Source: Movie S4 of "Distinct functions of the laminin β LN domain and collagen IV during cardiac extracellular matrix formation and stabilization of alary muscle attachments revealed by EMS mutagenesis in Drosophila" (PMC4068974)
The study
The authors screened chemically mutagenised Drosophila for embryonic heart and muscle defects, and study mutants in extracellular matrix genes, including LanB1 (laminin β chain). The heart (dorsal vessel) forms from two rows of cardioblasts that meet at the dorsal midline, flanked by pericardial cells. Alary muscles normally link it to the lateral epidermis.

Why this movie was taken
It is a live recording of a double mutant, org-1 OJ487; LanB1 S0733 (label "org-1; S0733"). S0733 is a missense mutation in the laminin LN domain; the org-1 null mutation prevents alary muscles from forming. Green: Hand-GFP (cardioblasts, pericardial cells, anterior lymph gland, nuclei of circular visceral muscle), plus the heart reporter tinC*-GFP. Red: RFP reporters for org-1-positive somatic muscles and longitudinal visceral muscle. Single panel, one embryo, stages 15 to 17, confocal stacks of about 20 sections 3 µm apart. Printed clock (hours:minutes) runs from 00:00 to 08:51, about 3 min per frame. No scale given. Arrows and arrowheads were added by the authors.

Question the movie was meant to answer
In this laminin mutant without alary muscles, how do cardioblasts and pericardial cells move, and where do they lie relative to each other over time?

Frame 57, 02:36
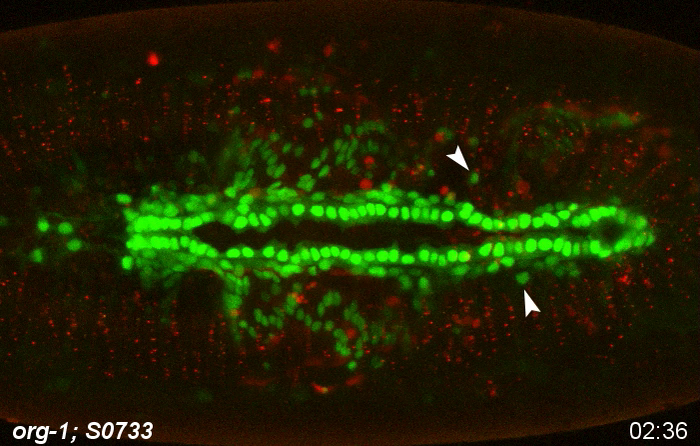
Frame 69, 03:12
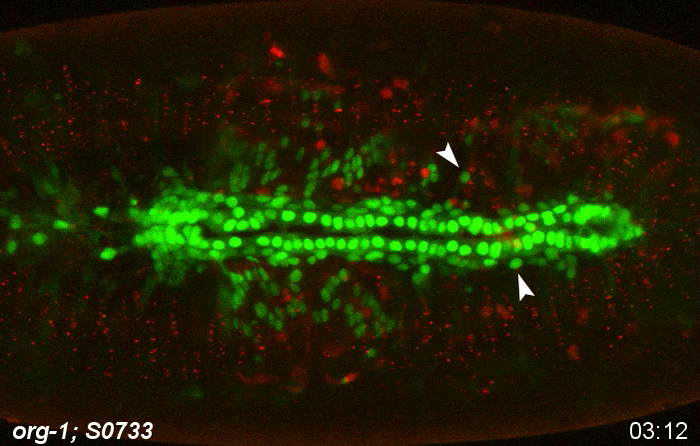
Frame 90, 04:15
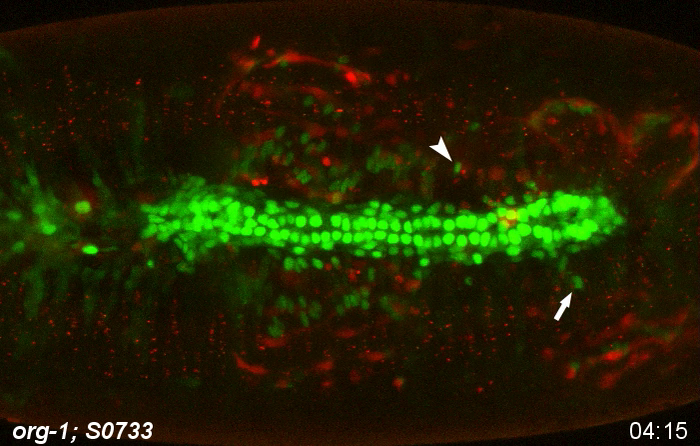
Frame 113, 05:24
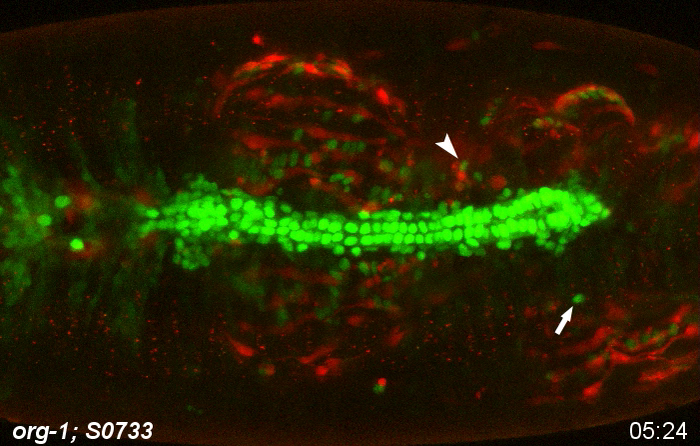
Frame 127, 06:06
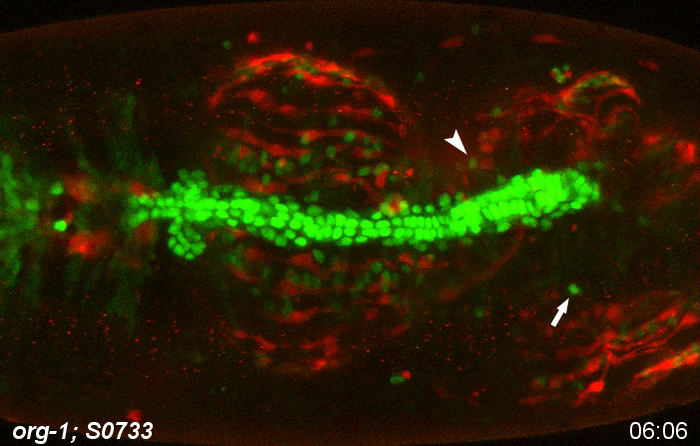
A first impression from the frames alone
A cell drawn out on a strand steps outward only after the strand has gone. At about 04:09 the arrowed cell is elongated and joined to the heart edge by a faint GFP strand. The strand is no longer visible at 04:18, and the notes place the next outward step at 04:27 to 04:48. Alary muscles are genetically absent, so they should not supply the pull. The delay argues against elastic recoil from the visible break. Lateral crawling, an unlabelled tissue tether or a last hidden link are all open.

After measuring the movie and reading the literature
Stray heart-side cell loses a thin tether
In one fly embryo with faulty laminin and no alary muscles, one heart-side cell moved outward while still joined to a neighbouring cell by a thin green strand, and moved outward again after the strand had vanished from view.

What cannot be answered comes first: this is one cell in one embryo, and nothing here tests what the strand is, whether it bears load, or what moves the cell.

Pericardial cells normally stay beside the heart tube. When laminin is faulty they come loose, and the source paper argues that contracting alary muscles pull them sideways. This double mutant has no alary muscles, yet one cell ends up far out. The first reader saw it joined to the heart by a strand and stepping outward only after the strand had gone.

The strand is real. In frames 87-90 a thin GFP line runs from the arrowed cell to a second, dimmer green cell beside the heart. It exceeds every other direction tested around the cell in four of four frames, narrowly in the last, and is at background in seven of seven frames after that. It is a link between two cells, not directly to the heart edge.

The order of events needs correcting. The cell moved out 17 pixels before the loss (frames 84-89), back 10 as the strand was lost, then out 23 by frame 104, where it stayed. The neighbour was drawn outward at frame 89 and then returned to the row. The second step is delayed, and the cell did not spring outward at the break, which supports the reader's argument against recoil.

Some measurements weaken this. The cluster had already swung out and back around frames 77-80, so the first step is partly within earlier movement. The heart moved inward 5-7 pixels at the same time as the strand was lost, so about half of the neighbour's return is shared motion. The second step is firmer: surface dots stayed still, and heart and viscera moved only -2 to +4 pixels.

What pulls is unknown. A mobile red body lay near the cell in nine of nine frames at 82-90 and matched its path outward, but it was absent at 91-93, present in only five of twelve frames of the second step, and such bodies occur in control fields. Crawling and an unlabelled link remain open.

None of three sibling movies repeats the sequence. The paper reports rare single displaced cells, and Figure 5K is a still of this moment; the passages read do not discuss the strand or timing. Detachment in matrix mutants is established. What remains new is the timing in a single cell: a small detail of a known phenotype.

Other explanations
1. A moving red body (macrophage or debris) escorts or pulls the cell, or a deep local layer carries both: 0.3, first step only. For: red body within 22 px in 9 of 9 frames 82-90, and its y goes 275 to 292 over frames 84-89, matching the cell. Against: one of four control fields also has a red body in nearly all frames; near the cell 0 of 3 frames at 91-93 and only 5 of 12 at 93-104, not at one consistent position; the arrow mask may hide some; identity and depth unknown.
2. Active crawling: 0.25. For: slow second step, 2.1 px/frame, no strand. Against: no leading protrusion seen, though the reporter is not a membrane marker.
3. General tissue shift: 0.15. For: correlated jitter, shared inward move at 89-90, earlier swings. Against: dots still, heart and viscera moved only -2 to +4 px during the +22.6 px step.
4. Outward elastic recoil of the cell from the visible break: 0.05. Against: y 284, 286, 279, 281 at frames 91-94, no net outward move until about frame 95, then gradual. This supports the first reader's point, at 3 min sampling.
5. Strand is another cell's process crossing in projection: 0.15. Against: it joins the same two cells in 4 frames while both move. No z data.
6. Hidden outer link, trachea or muscle remnant: 0.2, unlabelled, untested.
These are not exclusive.

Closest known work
Nearest opened: PMC4068974 (source; passages and Figure 5 opened): same cell, same detachment, strand visible in 5K; what is left as new is only the order and timing of strand loss and the two outward steps, in one cell. PMC3708815 (Lonely heart/Pericardin, passages opened): matrix loss makes pericardial cells detach in larvae, and it cites detachment in lanA and lanB2 mutants; later stage, no strand in passages read. PMC10822924 (alary muscle review, passages opened): alary muscles need org-1, and ECM links them to pericardial cells and heart. PMC5695906 (passages opened): LanB1-mutant hemocytes migrate, more slowly; bears only on the red-body rival. PMC5936059 (not opened, abstract opening only): matrix holds pericardial cells near the heart.

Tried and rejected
Automatic tracking failed when clusters merged; hand seeds with local refinement were used, and identity before frame 84 is not secure. Drift and repeated frames were rejected. Heart-edge distance was noisy because docked cells merge with the edge. A dim cell separates at the tail tip at frames 98-106, but the heart is shortening away from it, so it is not counted as a repeat. A faint vertical green stripe near x 555 persists after the strand is gone and is not the strand. The red-body association was checked against control fields and is only suggestive. A search for in vivo tethers returned nothing on pericardial cells.

